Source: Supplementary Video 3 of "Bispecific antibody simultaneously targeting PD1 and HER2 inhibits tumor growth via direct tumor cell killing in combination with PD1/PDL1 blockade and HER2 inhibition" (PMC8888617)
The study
The authors build a bispecific antibody, trastuzumab (anti-HER2 IgG) carrying two anti-PD1 scFvs from antibody 609A, and test it on cultured cells and mouse tumours against the two parental antibodies.

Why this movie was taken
It belongs to the live imaging of T cells mixed with tumour cells. Green: PD1-overexpressing Jurkat T cells, stimulated and prelabelled with an Alexa Fluor 488-conjugated antibody that binds PD1. Orange-red: N87 human gastric cancer cells, prelabelled with an Alexa Fluor 546-conjugated anti-HER2 antibody (19H6-Hu). The paper describes two conditions: 488-labelled bispecific antibody, or 488-labelled 609A plus trastuzumab. The file does not say which is shown; the bispecific is more likely. Single two-colour fluorescence view, probably with a 40× objective. No clock or scale bar is visible in the frames supplied; the frame interval is not stated.

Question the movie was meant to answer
How do the T cells and tumour cells behave towards each other over time, and does the distribution of either label change?

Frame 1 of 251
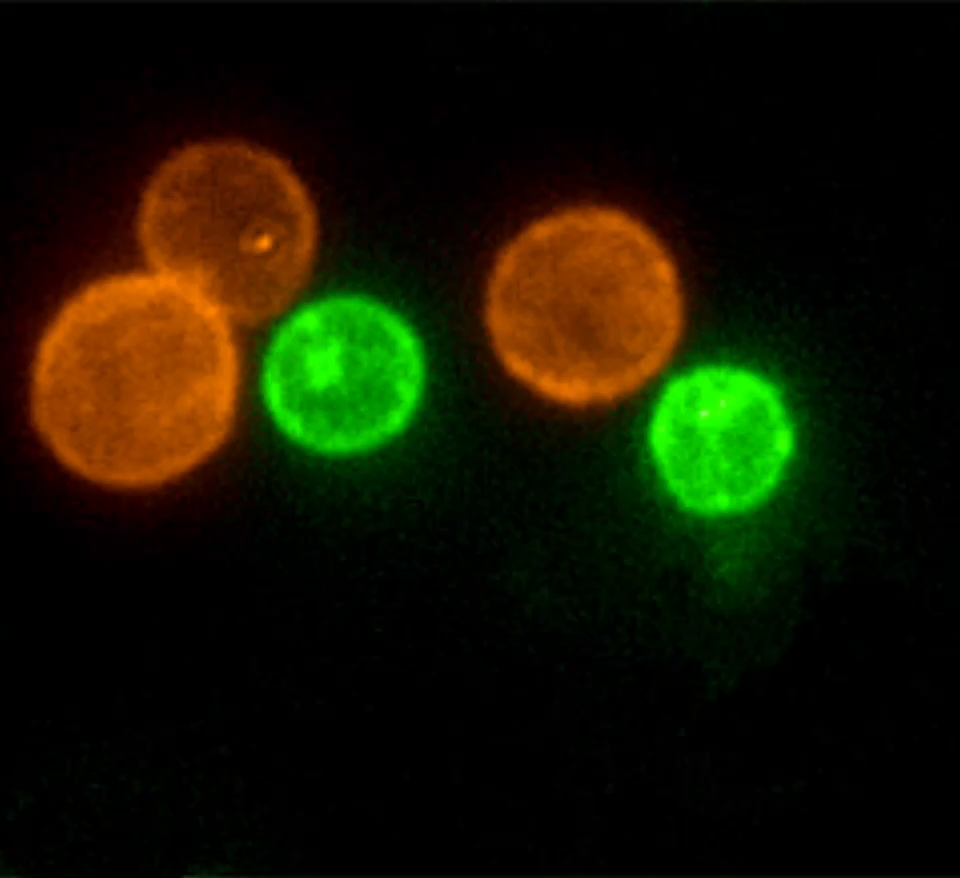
Two cell types that have little reason to bind tightly on their own are being offered a possible molecular bridge. N87 gastric cancer cells carry abundant HER2, a receptor tyrosine kinase, on their plasma membrane. The Jurkat T cells overexpress PD1, an inhibitory receptor that normally damps T-cell signalling when it engages PD-L1 or PD-L2. An antibody against PD1 can block that brake. The bispecific can also hold PD1 through its scFvs while its trastuzumab arms remain free to grip HER2, whereas 609A plus trastuzumab cannot link the cells this way. If bridging occurs, the cells should stay together and labelled PD1, HER2 or both may gather at the contact.

At the start, three rounded N87 cells, two of them adhering or overlapping, lie beside two smaller T cells. HER2 label outlines each tumour cell fairly evenly, with one bright spot in the dimmest cell, perhaps internalised antibody. PD1 label also rims the T cells, but forms an off-centre patch in the left one and several patches in the other: surface clusters or endocytosed complexes, which this view cannot separate. Both T cells sit close to tumour cells, one almost touching, yet neither flattens against its neighbour, neither label concentrates at the facing membranes, and no PD1 label is evident on tumour cells. No mature synapse is visible yet.

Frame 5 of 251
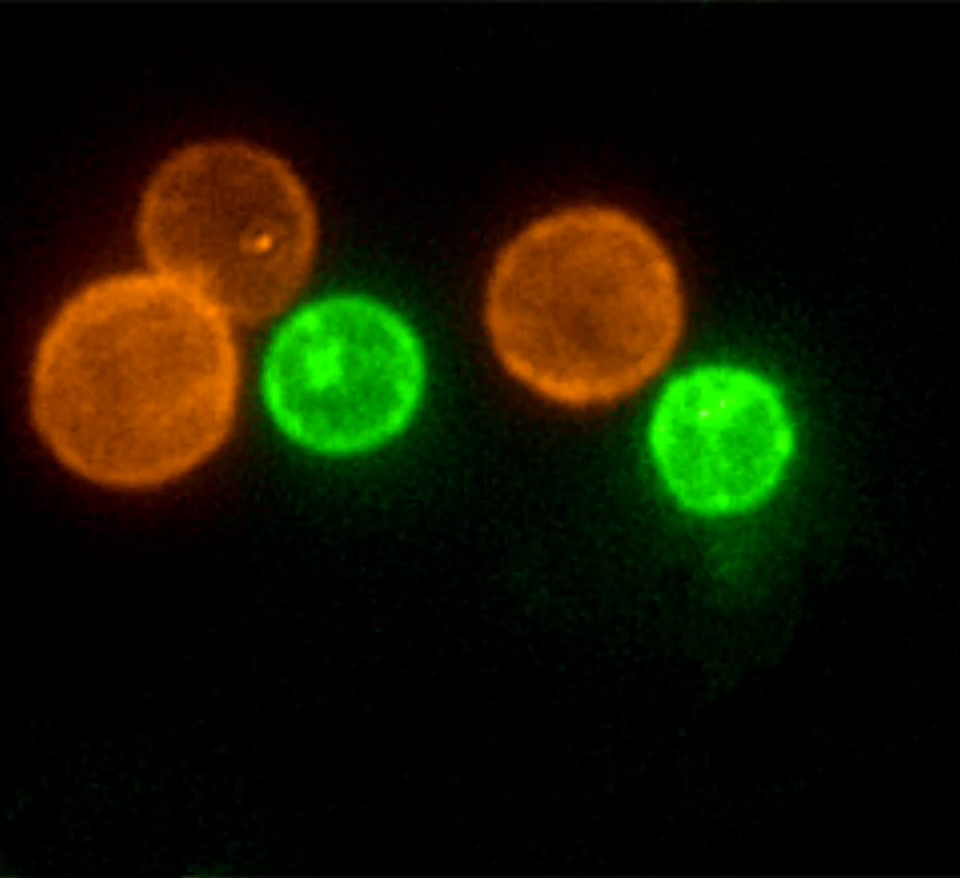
The T cells and tumour cells did not visibly change over these frames. Both T cells keep their round shape and their distance from the neighbouring N87 cells, the PD1 patches stay where they were, and HER2 still outlines the tumour cells without gathering on the sides facing a T cell. Even the bright HER2 spot in the dimmest N87 cell has not moved, although an endosome carried along microtubules would normally shift within seconds to minutes.

This stillness probably means that little time has passed, and the movie may even be repeating one captured image, because the frame interval is unknown. It therefore cannot show whether the cells are tethered or merely resting side by side, and it argues neither for nor against an antibody bridge.

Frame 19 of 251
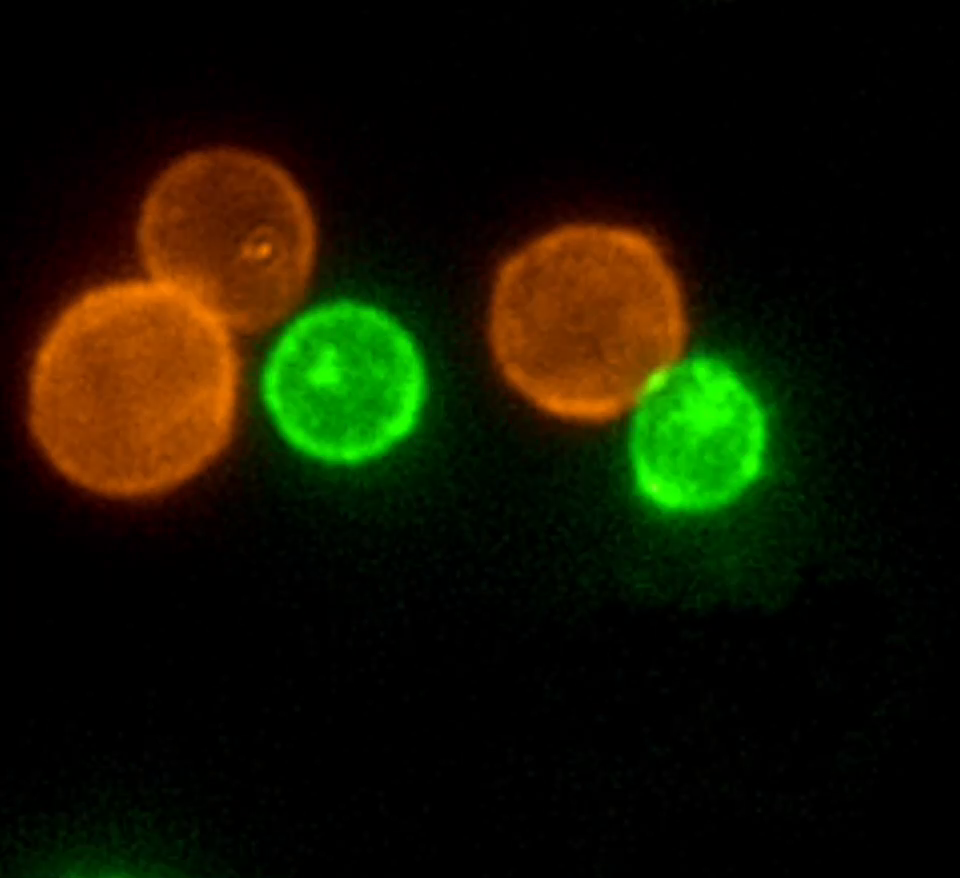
The T cell that almost touched the lone N87 cell has now made contact with it. Both cells shifted toward each other beyond the slight drift shared with their neighbours, and the T cell has become less round, with its PD1 patches rearranged. That shape change suggests its actin cortex is remodelling, although passive settling could have brought the membranes together.

A small PD1-rich spot now sits at the junction, overlapping the HER2 label. PD1 held by antibody whose trastuzumab arms grip HER2 would be trapped there as it diffuses, so this may be an early bridge. Simple overlap of two membranes, or an existing PD1 cluster carried to the contact, would look similar. HER2 shows no clear enrichment there, and PD1 also stays bright at the T cell's far side, so this is not a mature synapse.

The other T cell remains round beside its N87 neighbours, so proximity alone has not reorganised its PD1.

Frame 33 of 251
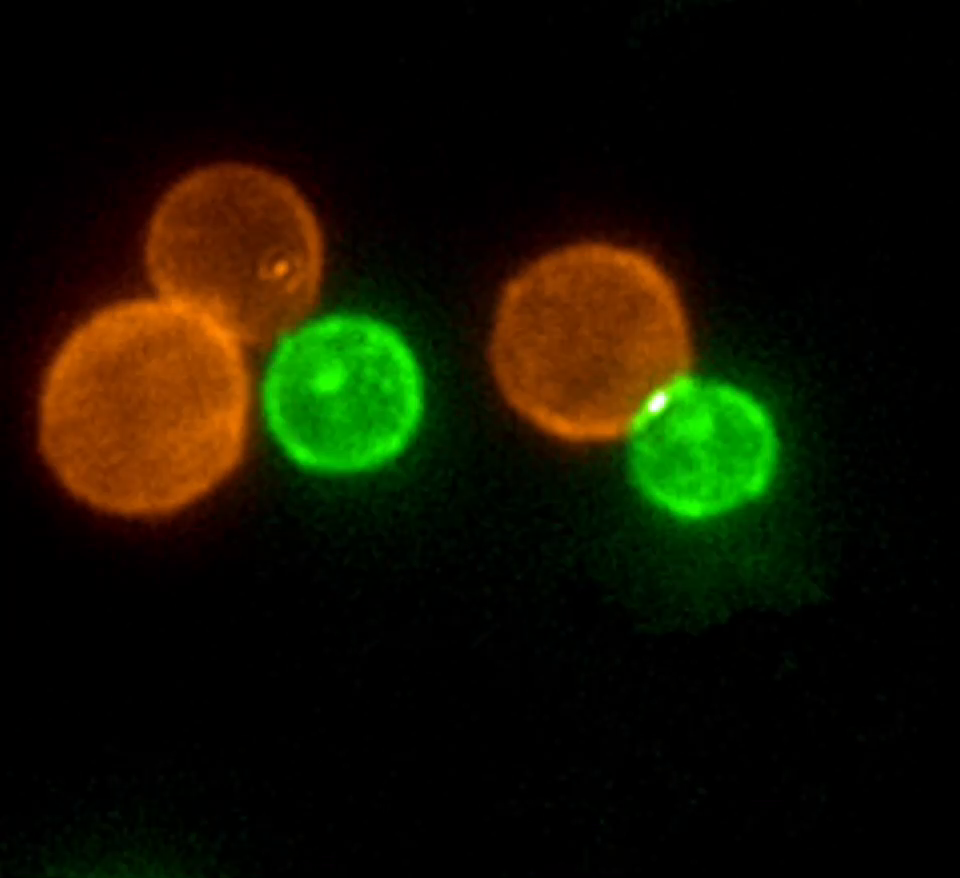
The T cell has turned its first touch of the lone N87 cell into a focused junction where PD1 concentrates. The small PD1-rich spot has become intense enough to overload the display, and its pale core looks as though HER2 had gathered there too. That reading is not safe: the brightest PD1 spots on this T cell also looked pale at frame 1, when it touched nothing. Beside the spot, HER2 on the tumour rim is no brighter than elsewhere.

Diffusing PD1 trapped by antibody that grips HER2 across the gap would produce such a compact peak. HER2 is abundant on N87 cells, so it could pin incoming PD1 without visibly gathering itself. Folded or overlapping membranes are possible but would less easily give so sharp a spot. The T cell has widened, with a PD1 patch near the contact, probably through cortical remodelling. PD1 still rims its far side, so recruitment is partial, and a faint ragged veil of PD1 label beyond that side may be thin membrane spread below focus.

The other T cell now sits closer to the N87 pair and perhaps touches the dimmer cell, but its PD1 shows no comparable gathering.

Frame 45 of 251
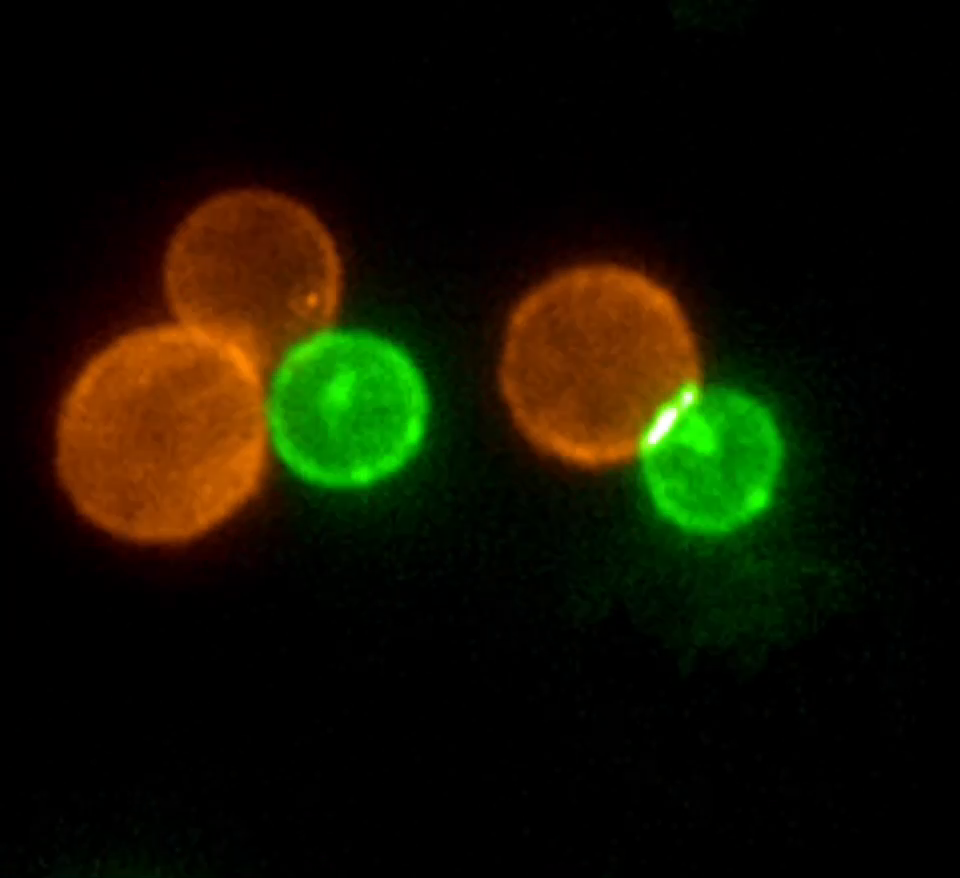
The first junction is growing from a spot into a broad adhesive contact. An intense, slightly broken PD1 band now lies along the flattened boundary between the lone N87 cell and its T cell. This fits zippering: each antibody link holds the membranes close enough for neighbouring receptors to bind, and diffusing PD1 is trapped as it arrives. The band is probably an edge-on view of a disc-shaped contact. Its growth makes a carried-in PD1 cluster or a simple fold less likely. HER2 beside the band is not raised above the rest of the tumour rim, so only PD1 recruitment is shown.

The T cell's far side is about a fifth dimmer in PD1 label than at the start, apart from one patch, whereas the second T cell, imaged with it, has hardly changed. That fits PD1 draining toward the contact better than bleaching. A PD1-rich patch also lies just behind the junction, either clustered membrane or internalised receptor.

The other T cell now appears to touch the larger N87 cell too, but its PD1 is not enriched there, so touching alone does not produce the band.

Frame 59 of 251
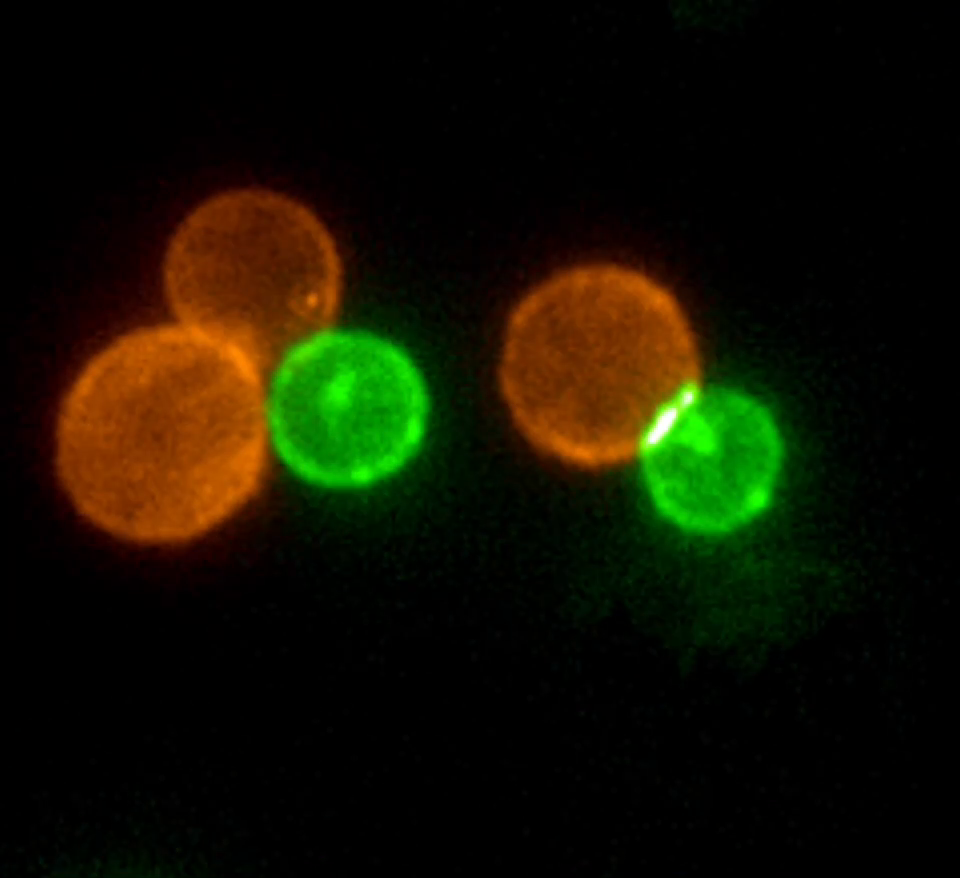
Neither pair visibly changed over this interval. The PD1-rich band between the lone N87 cell and its T cell keeps the same length and slight break, and the PD1 patch behind it stays in place. The other T cell still rests against the larger N87 cell without PD1 enrichment.

A contact held by many antibody links could be this stable, but even the PD1 patches and the HER2 spot in the dimmest N87 cell, which should jostle in living cells, are motionless. The movie is therefore holding one captured image again, so this is not evidence that the junction has stopped growing or that the second pair has failed to bridge.

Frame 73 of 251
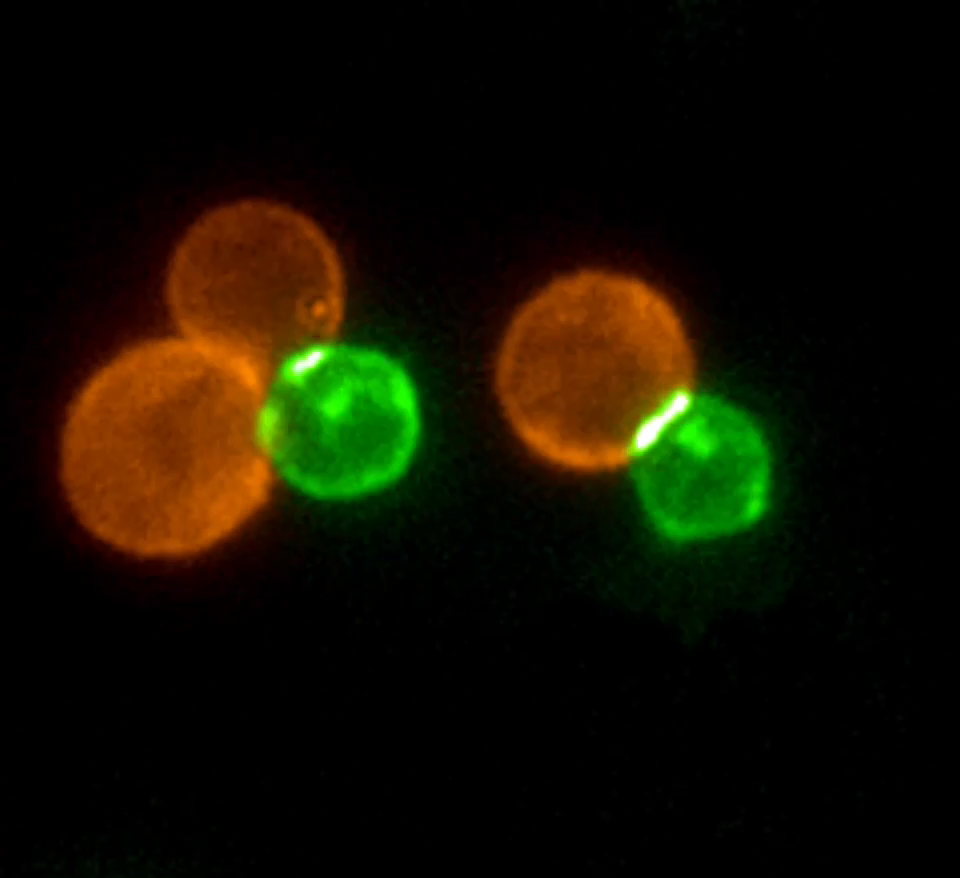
The second T cell is now gathering PD1 at its contacts with both N87 neighbours, so receptor trapping has begun independently in another group of cells. A compact, intense PD1 band appears first and brightest against the dimmer N87 cell. A weaker PD1 patch starts at the larger one and then strengthens. There PD1 is not yet bright enough to overload the display, so HER2 can be judged: it is lower along the contact than on the rim either side, so the patch is not a joint enrichment. The dimmer cell carries less HER2 label, so the order probably reflects how closely the membranes met rather than HER2 abundance.

Two PD1 accumulations on one T cell fit local antibody bridging wherever membranes touch, without requiring a single polarised synapse, although T cells can form several synapses. The central PD1 patch has not moved to either contact. This also revises my frame 45 reading: touch may lead to a band after a delay, once the membranes come close enough.

The first junction has become a more continuous band, consistent with its gap filling in, and PD1 on its T cell's far side is now about a third below the start. That T cell has grown angular, as has the second more mildly, probably through cortical tension and adhesion.

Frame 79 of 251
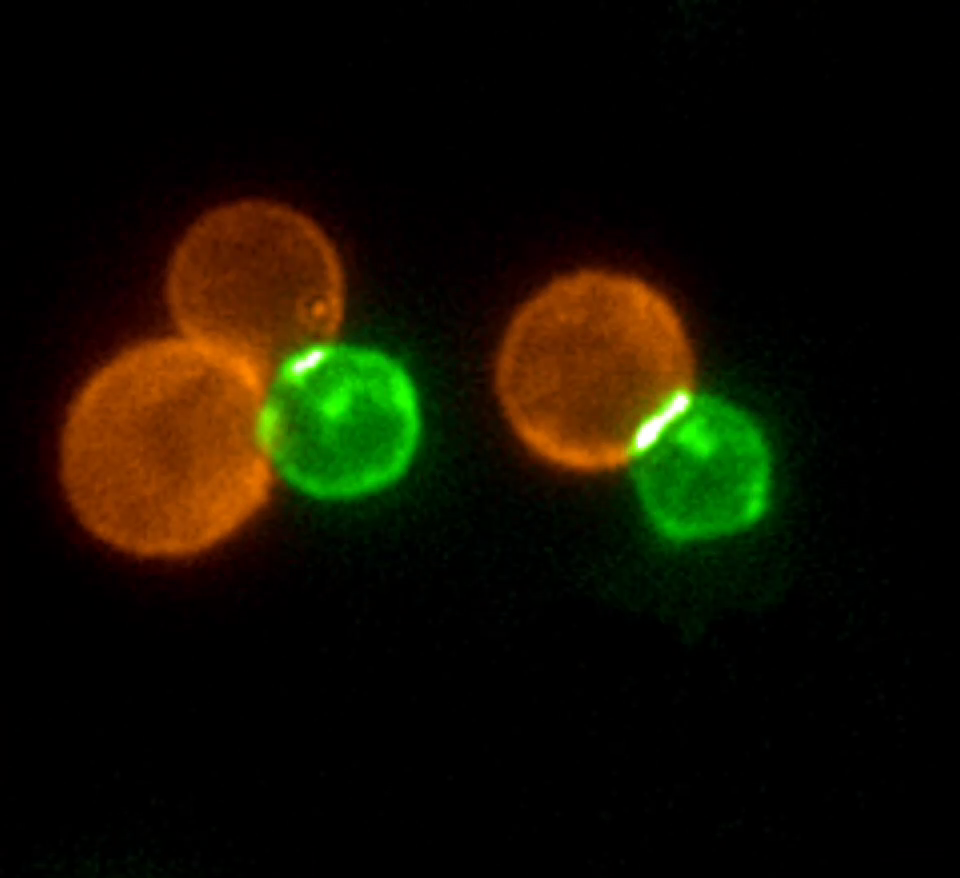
The three contacts did not visibly change over this interval. The PD1-rich band joining the lone N87 cell to its T cell keeps its length. On the second T cell, the compact band against the dimmer N87 cell and the weaker patch against the larger one are as they were, and the PD1 patches inside both T cells are motionless. As before, one captured image is being held, so this says nothing about whether receptors are still being trapped or whether the links are stable.

The contact with the larger N87 cell is not yet a secure junction. PD1 is bright there, but HER2 is not raised above the neighbouring rim, so overlapping membranes could produce the mixed signal. A flatter boundary, or PD1 sharpening into a narrow band along it, would favour antibody bridging.

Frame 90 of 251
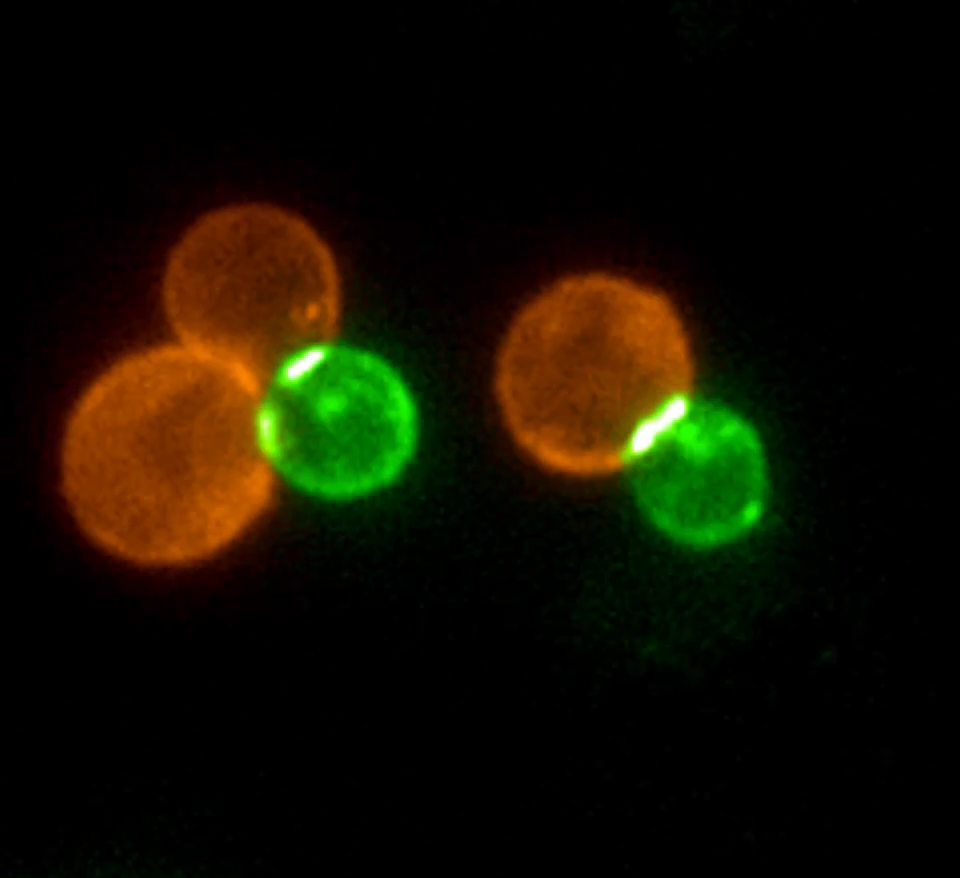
The second T cell has now converted its doubtful contact with the larger N87 cell into a probable second junction. The patch there has sharpened into a short band along the boundary, meeting the test I set at frame 79. Its small pale core should not be read as HER2 rising: it is where PD1 label overloads the display, and on either side of it HER2 stays below the rest of the rim. PD1 is therefore the receptor seen to gather, as expected if a large HER2 pool on the tumour cell holds a scarcer receptor arriving from the T cell. The band against the dimmer N87 cell has also thickened and lengthened, so one contact is not visibly growing at the other's expense, and the T cell still has PD1 around its free rim to supply both.

The first junction keeps roughly its length, suggesting that its spread has slowed. Its T cell has become rounder while staying attached, so the angular shape was transient and not needed to hold the contact. The PD1 patch behind that junction is more diffuse, through dispersal, movement out of focus or bleaching.

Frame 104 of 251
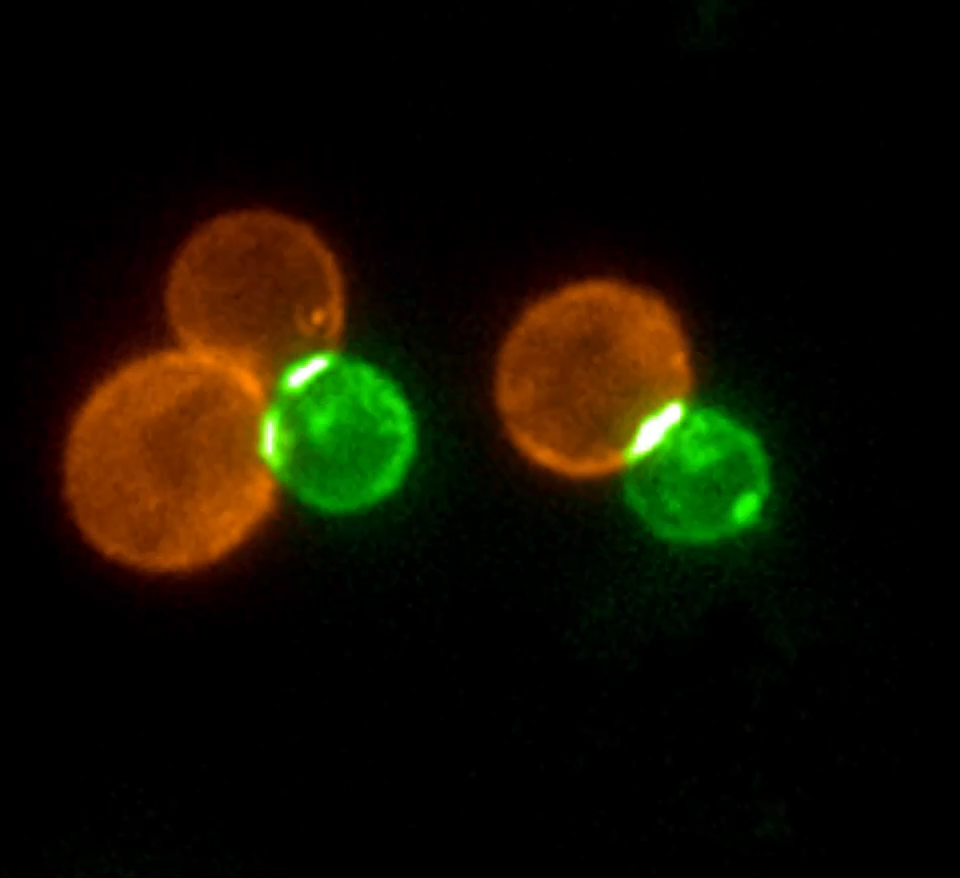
The second T cell is strengthening its junction with the larger N87 cell, probably because more PD1 is being trapped where the membranes meet. The cells held still at first, one repeated image. The contact then changed from a short patch to a straight, intense PD1 band along a flattened boundary, which makes simple membrane overlap less likely. The band overloads the display, so HER2 within it cannot be judged, and HER2 at its ends is not raised. The band against the dimmer N87 cell persists, so this T cell keeps both partners, while its central PD1 patch has become more diffuse and its far side is about a fifth dimmer in PD1 than at the start.

The first junction has begun to shorten, by about a seventh, and to thicken slightly. Its T cell has broadened, and a PD1 patch at the pole away from the contact has enlarged and brightened. This PD1 may be gathering in a rear membrane cap or in endosomes, or a cluster may have moved into focus. Either way, not all labelled PD1 is drawn to the junction.

